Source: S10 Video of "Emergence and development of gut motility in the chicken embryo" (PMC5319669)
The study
The authors dissect the gastrointestinal tract from chicken embryos, film it by time-lapse at successive embryonic days, and analyse whether and how the gut wall moves. They also test drugs and ionic conditions, stain sections for smooth muscle and neurons, and keep young guts in organ culture.

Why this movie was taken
It belongs to the organ culture part. A gut (hindgut to stomach, mesentery removed) was dissected at embryonic day 4 (E4) and kept for 6 days in DMEM with antibiotics at 37.5°C. Cultured guts were filmed daily, directly in the culture dish; a companion movie shows an E4 gut after 1 day of culture. No drug is mentioned for this sample. Single panel, greyscale stereomicroscope view, no fluorescent marker: brightness is only light from the tissue. The paper does not say which part of the gut is which in this view. Frames are 4 s apart; the printed clock runs from 00:00 to 33:04 min:sec. Scale bar 1000 µm.

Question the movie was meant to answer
Does the wall of a gut cultured for 6 days move, and if so where, how often, by how much, and does any movement travel along the gut?

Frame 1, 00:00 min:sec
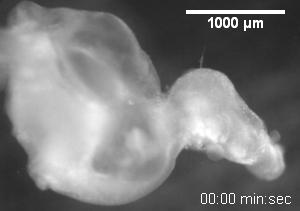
This explant is an embryonic gut: an epithelial tube wrapped in mesenchyme, part of which becomes circular smooth muscle. At E4, when it was dissected, that muscle had hardly begun to differentiate. Other work on young chick guts shows that the first peristalsis is myogenic: calcium enters the muscle cells, spreads between them through gap junctions, and drives a ring of constriction that can travel either way, before enteric neurons are needed. The culture asks whether this machinery can mature and run without blood supply, mesentery or the rest of the embryo.

After six days, the gut has kept an organised wall. A distended sac about 1.7 mm across, with smooth margins and translucent areas that suggest fluid-filled cavities, joins through a narrow neck to a denser, tapering limb. The sac may be the stomach, but the segments are not identified. Rounded bulges and a ragged margin on the limb probably reflect healing cut edges, outgrowth or some cell shedding.

Its contractile state is still unknown. The neck could be fixed anatomy or a sustained constriction, and one frame cannot separate them. Active muscle should make the wall narrow and relax repeatedly; a travelling wave should do so at successive sites.

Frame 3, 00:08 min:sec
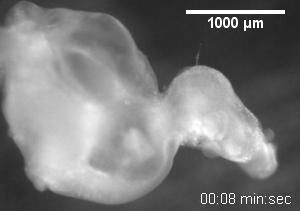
The explant is moving, and not only as a drift of the whole gut: the sac fills out while the limb draws in toward it. The sac's flank opposite the neck starts with a dent beside a small knob on its lower margin. The flank moves outward by about 40 µm, and the dent loses about a quarter of its depth. The neck shifts the same way by 25-30 µm, but the free tip of the limb moves about 70 µm, so the limb's visible length shortens by about 3-5%.

The flank muscle is probably relaxing from a contraction that began before the record, letting fluid return to the sac and the limb follow. Seconds are the right timescale for muscle, whereas growth or healing would be far slower. The limb's extra shortening may be active, but bending or tilting could mimic it, and gut beyond the view could also pull. Longitudinal muscle normally appears later than circular muscle in chick, so a longitudinal contraction is not the obvious explanation.

The neck narrows by only about 5%, and no ring of narrowing travels along the wall. Repetition would strengthen the case for muscle.

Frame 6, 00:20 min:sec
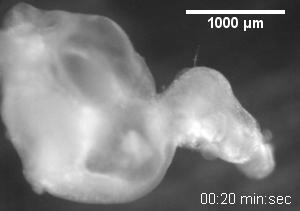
The sac finishes filling out as the limb's drawing-in slows and stalls. The flank opposite the neck moves outward by another 35 µm or so, and its dent becomes slightly shallower, which fits muscle there relaxing and the sac recoiling. The tip moves about 25-30 µm toward the sac in the first 4 s while the neck's lower angle hardly moves. The neck then catches up by a smaller distance, and the tip barely moves after that, with a rebound of about 10 µm at most, close to measurement error. Limb length therefore ends about where it was at 00:08.

The limb's shoulder next to the neck flattens slightly while the neck stays about as wide. Local muscle shortening on the limb could cause this, but so could slight bending or rolling as the sac shifts. Because parts of the gut move at different times and the flank moves farther than the knob, simple dish drift cannot explain it all. The tip-then-neck order could suggest spread, but no ring of narrowing travels along the tube, so peristalsis is not shown.

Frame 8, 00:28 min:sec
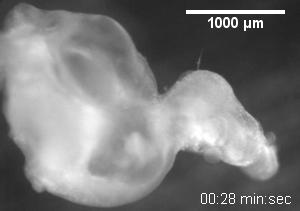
The explant reverses direction: tip, dome and neck all move back outward, away from the main body of the sac, by roughly 35-45 µm. The limb does not re-lengthen much, because neck and tip travel about equally far and only tilt slightly, so it is probably being carried.

The sac is the better candidate for the driver. Its flank opposite the neck draws inward by about 40 µm, mostly within the first 4 s, and the dent beside the knob suddenly deepens by about 30 µm, while the far lower wall bulges out by about 30 µm. The upper corner and the knob hardly move, so rigid drift or simple rotation cannot explain the change. Smooth muscle in that flank is probably shortening and pushing enclosed fluid and the neck ahead of it, although pull from gut outside the view remains possible.

This is a renewed denting of the flank that was filling out before. One reversal is not yet a rhythm, and no narrowing travels along the limb.

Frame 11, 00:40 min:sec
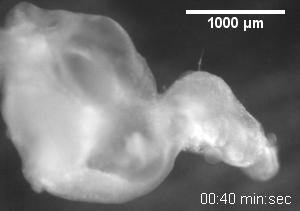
The sac's deformation reverses: the flank opposite the neck relaxes or is pushed out, while the lower wall draws in. The flank moves back by about 25-30 µm, undoing much of its inward pull. The lower wall, which had bulged, flattens and rises by about 40 µm, and the floor of the translucent chamber rises with it. Most of this change happens by 00:36; then the sac nearly holds its shape. The knob between the two regions hardly moves, so this is local deformation, not drift.

Smooth muscle in the lower wall is probably shortening and driving fluid toward the relaxing flank. Activity could have spread there from the flank, but elastic recoil, tilting or a pull from outside the view could also contribute.

The limb tip stays put and the neck keeps its width, with only slight flattening of the dome's outer shoulder. The sac therefore reshapes largely without moving the limb, which supports local sac activity. Opposite movements at two sites resemble a handover, but do not yet show a travelling wave.

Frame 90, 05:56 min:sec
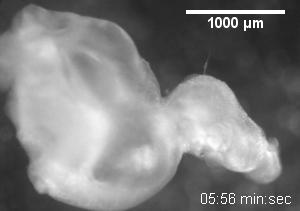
The sac contracts again, probably through circular or oblique smooth muscle in the flank opposite the neck. Between 05:52 and 05:56 that flank moves in by about 70 µm, or about 95 µm from its outward position some 20 s earlier. A crease forms beside the knob and the internal ridge shifts toward the neck. The knob itself shifts by about 45 µm, so only about 35 µm is local denting, and the rest is displacement of the sac. The lower wall and chamber floor sag, probably as fluid is pushed there. Pull from the blurred tissue behind the flank, possibly more gut, remains an alternative.

This is not the first such event. Abrupt denting recurs near 00:50-01:00, 01:20 and 01:40, then at 03:28. Each dent forms within 4-8 s and fades over roughly 20-40 s, a twitch-like course that fits muscle contraction and slower relaxation. The intervals are irregular, from about 20 s to more than 2 min.

A gentler swing of limb and neck, by about 40-60 µm every 40 s or so, continues between these events, probably from myogenic activity. Limb length and neck width end close to their values at 00:40, although the sac's upper end has crept by about 100 µm. No constriction visibly travels through the neck into the limb.

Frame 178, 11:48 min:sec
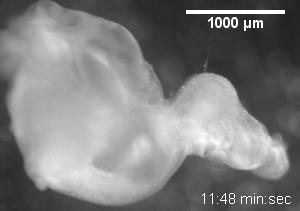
The sac relaxes from the contraction at 05:56, contracts just as strongly at 08:20, and then stops denting while the gentler rhythm continues. At 08:20 the flank opposite the neck moves in by about 100 µm within seconds, and the crease and steep internal ridge return. They fade over about 40 s and do not come back by 11:48.

The swing nevertheless keeps its period of about 38 s until about 10:50, with the limb's visible length shortening and recovering by 4-5% each time. The flank contraction is therefore not needed for each swing. Another driver must exist, perhaps limb or neck muscle, or gut hidden beside the sac; tilting could add to the apparent shortening.

Around 10:40-10:55 the tip moves outward by about 90 µm, past its earlier turning point, and the rhythm pauses for about 30 s. Between 11:36 and 11:48 the lower wall rises by about 25 µm, the tip moves outward by about 50 µm and the dome rises by about 80 µm, becoming taller and steeper. Muscle may be pushing fluid into the dome, but the sac's upper end shifts too, so part of this is tilting.

Neck width and limb length remain close to those at 05:56, and no ring of narrowing visibly travels.

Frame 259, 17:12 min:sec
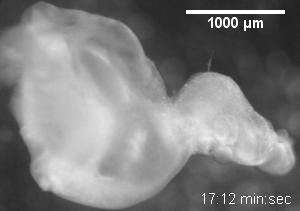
The sac's flank contractions return after a gap of about five minutes. The flank opposite the neck dents abruptly at 13:32, again at 14:04, and once more at 17:04-17:12. In the last event it moves in by about 70 µm after 17:04, or about 105 µm from 16:56; the crease beside the knob returns and the internal ridge shifts toward the neck. Circular or oblique muscle there is probably contracting and pushing fluid and the limb ahead: the tip moves out about 50 µm and the dome rises about as much. The knob shifts by about 45 µm too, so only about 35 µm of the inward movement is local denting.

The background swing is slower here, at roughly 50-60 s, and larger in the dome and neck. It continues between the flank contractions, so the two are not one event repeated.

The neck also changes width. From 16:12 to 16:32 it narrows by about 10%, gaining a sharp lower angle, then reopens by about 16:52 as the limb sinks. Circular muscle may be constricting and relaxing there, though tilting could mimic this. Neck narrowing comes before the flank contraction, but nothing visibly travels between them.

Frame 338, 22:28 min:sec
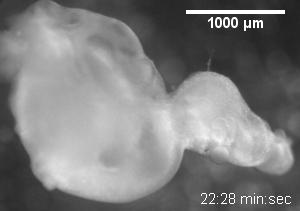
The sac recovers from the contraction at 17:12, contracts at 18:20, 19:36 and 20:36, and is relaxed again by 22:28, with the flank opposite the neck rounded and its crease gone. The event at 19:36 carries the flank in by more than 100 µm. These contractions come 60-75 s apart, closer than most earlier ones, and each fades within about a minute, so the wall survives repeated activation without staying clenched.

The gentler swing is regular here, about 43 s per cycle. In the latest one, the limb tip draws in by about 60 µm between 21:56 and 22:12 and returns by about 22:24. The limb's visible length falls by about 4% and recovers, so the limb is not simply carried along. Limb muscle may be shortening, although tilt toward or away from the viewer would look similar. As the tip draws in, the sac's lower wall sags by about 40 µm, and its sharp angle with the neck opens into a slope; both then reverse.

The knob moves about 60 µm toward the limb during the return, and the upper end shifts with it, so pull from hidden gut or tilting contributes. No constriction visibly travels along the limb.

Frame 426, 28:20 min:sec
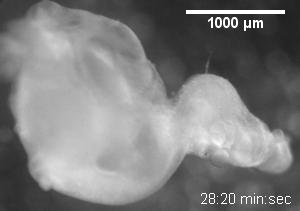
The explant is still contracting rhythmically after 28 min. The sac's flank dents abruptly at 24:00 and 24:36, then, after more than 2 min without an event, at 26:56 and 27:52. It recovers each time and leaves no lasting clench. The neck remains at least as wide as at 22:28.

The event at 27:52 belongs to this series. The dent deepens by about 30 µm within 4 s and the internal ridge sharpens, probably as the flank muscle shortens. The flank's overall inward movement is only about 40 µm, because the explant is meanwhile tilting the other way: the sac's upper end has shifted by about 150 µm since 27:36.

The dent then fades. From 28:00 to 28:08 the limb tip moves outward by about 50 µm while the knob lags, and the limb's visible length grows by about 3%, so this is not pure drift; it may reflect relaxation or displaced fluid. The tip turns inward again by 28:20.

The lower sac-neck angle opens as the tip moves outward, whereas at 22:28 opening went with inward motion, so it may be passive stretching rather than a reliable sign of junction muscle relaxing. The dome rises last, but no ring of narrowing visibly connects these steps.

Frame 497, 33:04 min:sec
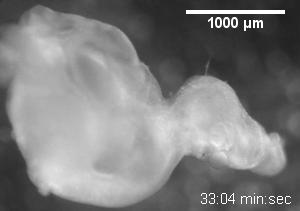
The cultured gut is still moving rhythmically at the end of the 33 min record. The sac's flank contracts at 29:16, 30:04, 30:40 and 31:40, again denting within seconds and relaxing over tens of seconds. After the last event it does not dent again, yet the limb completes another swing of about 40 s, supporting a separate driver for the swing.

This final swing is lopsided. The limb tip drifts outward by about 60 µm over roughly 30 s, then draws in by about 80 µm in the last 8 s. The limb base moves far less, so the limb's visible length falls by about 5-6% in those 8 s and ends about 4% shorter than at 28:20. Slow outward recovery and quick inward pull would fit passive refilling followed by limb muscle shortening. Tilting could contribute: the sac's upper end has shifted about 85-90 µm since 28:20, and the knob about half as much.

The dome first rises by nearly 40 µm, then sinks partway back, while the neck keeps its width within about 6%. No constriction visibly travels along the limb: local rhythmic activity is supported, peristalsis is not.

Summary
The gut wall still contracts after six days without blood supply, mesentery or the embryo. In the companion gut cultured for one day I see slow drift but no rhythmic swing, so this activity probably matured in culture. In the chick, circular muscle differentiates around E5-E6 and early contractions need no neural input (PMC8206791). Coupled muscle or pacemaker cells could explain the rhythm, but neither calcium nor nerves are visible here.

Two kinds of movement overlap. The sac's flank opposite the neck contracts abruptly about 21 times after the start, including 00:24, 03:28, 05:56, 08:20, 13:32, 17:08, 19:36, 24:00, 27:52 and 31:40. Each dent forms in 4-8 s, at the same place, and relaxes over tens of seconds. A gentler swing of limb, neck and sac continues between these events and runs to the last frame.

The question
Partly answered. The clearest local contraction is in the sac's flank: about 20-40 µm of local denting each time, up to about 100-130 µm when displacement of the whole sac is included. Its intervals are irregular, from 20 s to about 5 min.

The swing repeats every 38 s or so from 04:00 to 11:00, near 50-60 s around 12-18 min, then about 40-50 s. The limb tip usually moves 40-60 µm. The limb's visible length typically changes by 3-5% and the neck's width by a few per cent, about 10% near 16:32. Active limb or neck muscle is likely, but tilting could mimic part of this.

No ring visibly travels through neck or limb. Frames 4 s apart cannot resolve spread within the fast flank contraction. Peristalsis is not shown, though weak or fast waves are not excluded.

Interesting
1. Flank contractions have no fixed phase in the swing that I can show. From about 08:40 to 13:28 the flank makes none, yet the swing continues. Two regions may have their own pacemakers, or stretch may sometimes trigger the flank. Confident that the movements differ; unsure why. Calcium imaging of both regions, cutting at the neck and controlled distension would test this, with tetrodotoxin checking for a neural part.

2. The limb tip shifts outward near 11-13 min, after a pause of about 30 s, and the swing then slows for several minutes. Lost tone, refilling or settling of the explant could cause this. The shift and slowing are clear, a link is a guess. Pinning the sac and measuring luminal pressure would separate the causes.

3. The sac's lower translucent chamber fades gradually. Its bright inner mass stays visible until about 20 min and is lost to view by 21:40. The chamber becomes more distinct at each flank contraction, so part of the change is reversible; fluid may move or the sac may tilt. Lasting wall thickening is less likely but not excluded. Optical coherence tomography and luminal dye could test this.

